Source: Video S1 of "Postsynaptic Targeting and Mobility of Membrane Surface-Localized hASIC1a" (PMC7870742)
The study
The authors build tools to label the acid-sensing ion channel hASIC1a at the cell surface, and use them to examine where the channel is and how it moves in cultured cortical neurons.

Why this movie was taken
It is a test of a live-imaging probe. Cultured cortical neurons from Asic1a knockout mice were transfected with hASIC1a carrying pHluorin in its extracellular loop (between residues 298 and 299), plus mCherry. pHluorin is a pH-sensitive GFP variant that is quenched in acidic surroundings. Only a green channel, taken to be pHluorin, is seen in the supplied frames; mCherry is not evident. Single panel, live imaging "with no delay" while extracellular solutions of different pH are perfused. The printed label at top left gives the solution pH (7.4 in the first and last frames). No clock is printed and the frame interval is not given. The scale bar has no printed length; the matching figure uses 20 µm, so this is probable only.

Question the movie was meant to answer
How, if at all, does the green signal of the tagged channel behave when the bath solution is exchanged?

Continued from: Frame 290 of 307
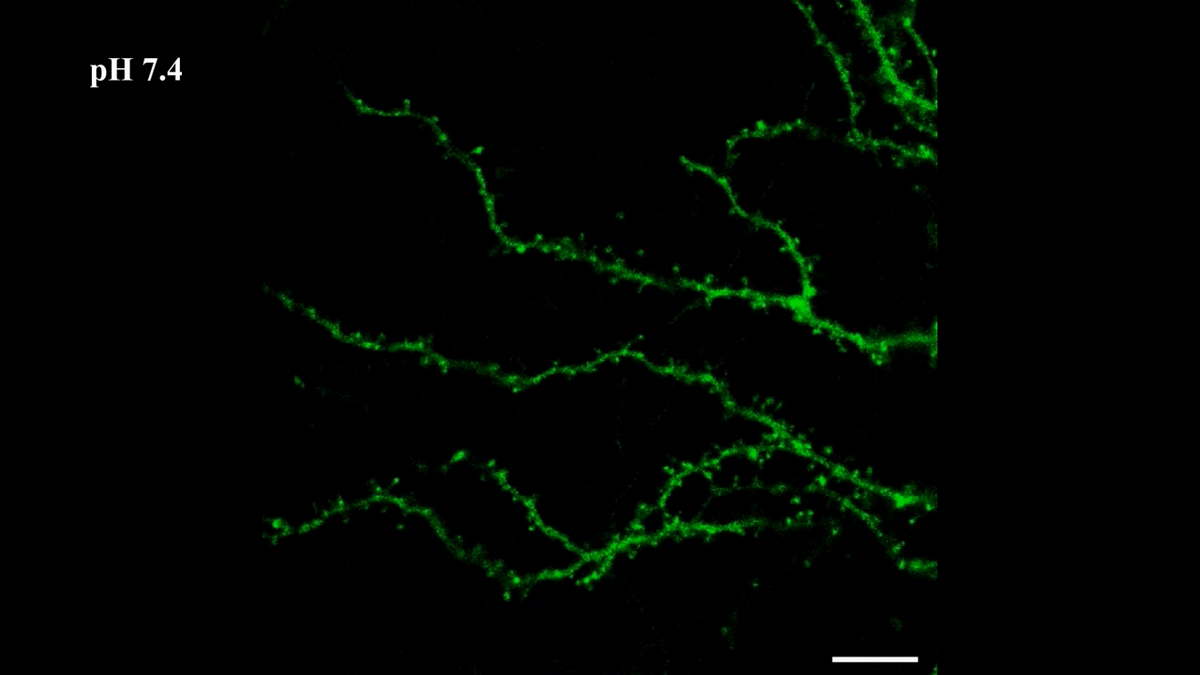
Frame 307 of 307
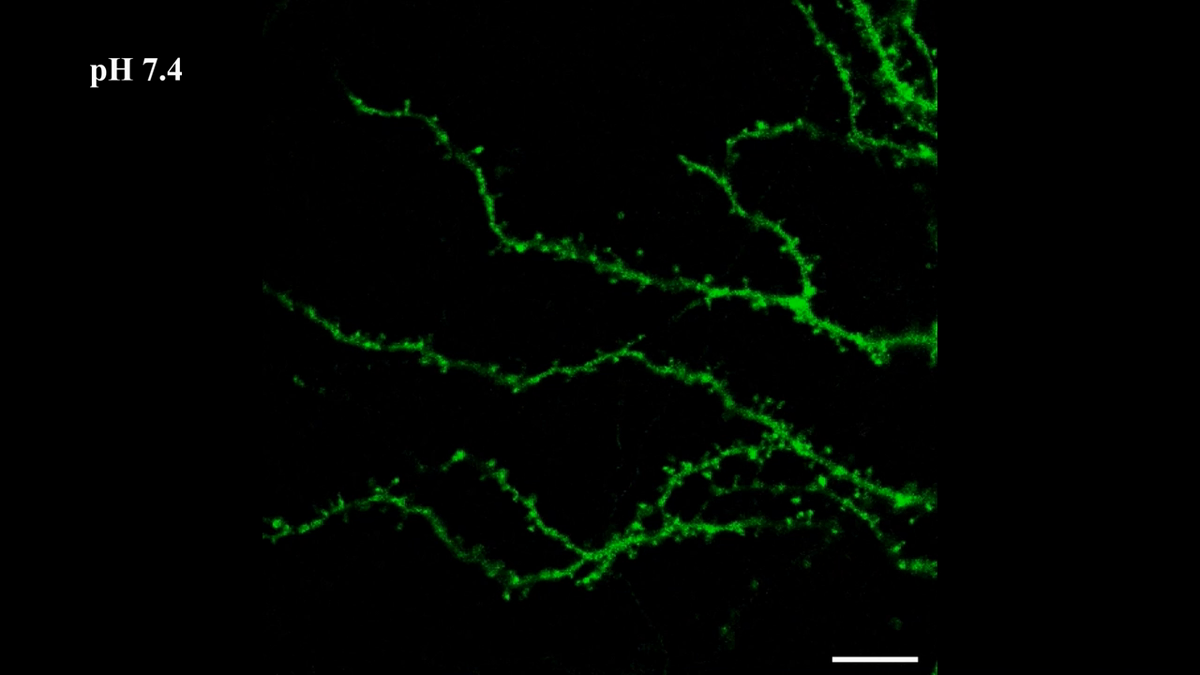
The surface channels end the movie in their resting pH 7.4 state, with pHluorin deprotonated and its signal on a plateau. The thick upper-right dendrites, last to recover, brighten by roughly another fifth, most of it within the next scan or two, and the upper left dendrite also gains; then both level off. Proton clearance is therefore complete by the end. A small late rise could come from focus, and no large, slower channel delivery is evident. The same spines persist on each branch, including the branch-point cluster. The puncta below the dendrites hold their signal.

Over four acid cycles, pHluorin has thus reported a reversible, acid-accessible surface pool, prominent in spines, and a shielded pool in shafts. Each return to pH 7.4 restores the total signal to within about 5% of its starting level, so no large net loss of surface channel builds up. The shielded pool is probably ER, but no ER marker confirms it. The probe separates exposed from enclosed channels; it cannot show gating, or turnover in which insertion balances endocytosis.

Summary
Tagged hASIC1a occupies two pools in these dendrites. Surface channels expose pHluorin to the bath, so extracellular protons quench it; enclosed channels are shielded. At pH 7.4 (frames 1–66), pHluorin marks shafts and spine-like heads, with only mild fading. Acid probably first touches the lowest puncta in frame 67. At pH 6.0 (by frame 69), protons quench the surface tags almost at once: spines and membrane margins fall to about 5% of their signal, while a smooth shaft core keeps about 40%, probably channel in near-neutral ER. Returning pH 7.4 deprotonates the tags. The lower dendrites recover first (frame 97) and the whole field by frame 102.

Three more acid pulses (frames 130–132, 194 and 258) repeat the loss, and washouts restore the same spines by frames 164, 227 and 290. The upper-right dendrites often lag by a scan or more, probably because solution exchanges more slowly there. By frame 307 the layout closely matches frame 1 and each plateau returns to within about 5% of the first, so four pulses cause no obvious spine loss or large net removal of surface channel. No clock is printed, and the file shows about three new scans in every five frames, so real rates are unknown.

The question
The signal falls to about 17% of its total when the bath goes from pH 7.4 to 6.0 and returns within a few frames of neutral solution reaching the cells, over four cycles. The movie answers this clearly: frames 67–69, 130–132, 194–195 and 258–260 show the loss, and 97–102, 160–164, 225–229 and 287–292 the recovery. Reversibility rules out bleaching as the main cause, and recovery in the same spines favours unquenching over new channel delivery.

The source of the residual core is only partly answered, since no ER marker is visible. In other cells superecliptic pHluorin is nearly dark at pH 6.0 (PMC4207750), and the spines here go nearly dark too, so incomplete quenching explains little of the core. Slow focus drift, bleaching and an unknown display scale limit exact comparison. Channel gating and balanced trafficking are not tested.

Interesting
1. Spines go dark in acid while shafts keep a core (frames 80, 224). Spine channel may be mostly at the surface, with the reserve in shaft ER. I am confident of the difference, moderately of ER; tiny spine pools could be too dim to see. An ER marker, a surface antibody to the tag, and NH₄Cl to reveal acidic vesicles would test this.

2. A punctum near the tip of the short lower dendrite survives all four pulses in place, keeping about 40–50% of its signal; a small stub near the end of the upper left dendrite also persists. They could be ER patches or near-neutral carriers. Confidence is low, as these are single structures. ER, Golgi and endosome markers, with z-stacks, could identify them.

3. The vertical thin process does not clearly follow bath pH, whereas the fine side process above the middle dendrite goes fully dark in acid and returns. Surface delivery may differ between neurite types, perhaps axon and dendrite, but autofluorescence could explain the first. Confidence is low. Axonal and dendritic markers plus untransfected controls would test it.

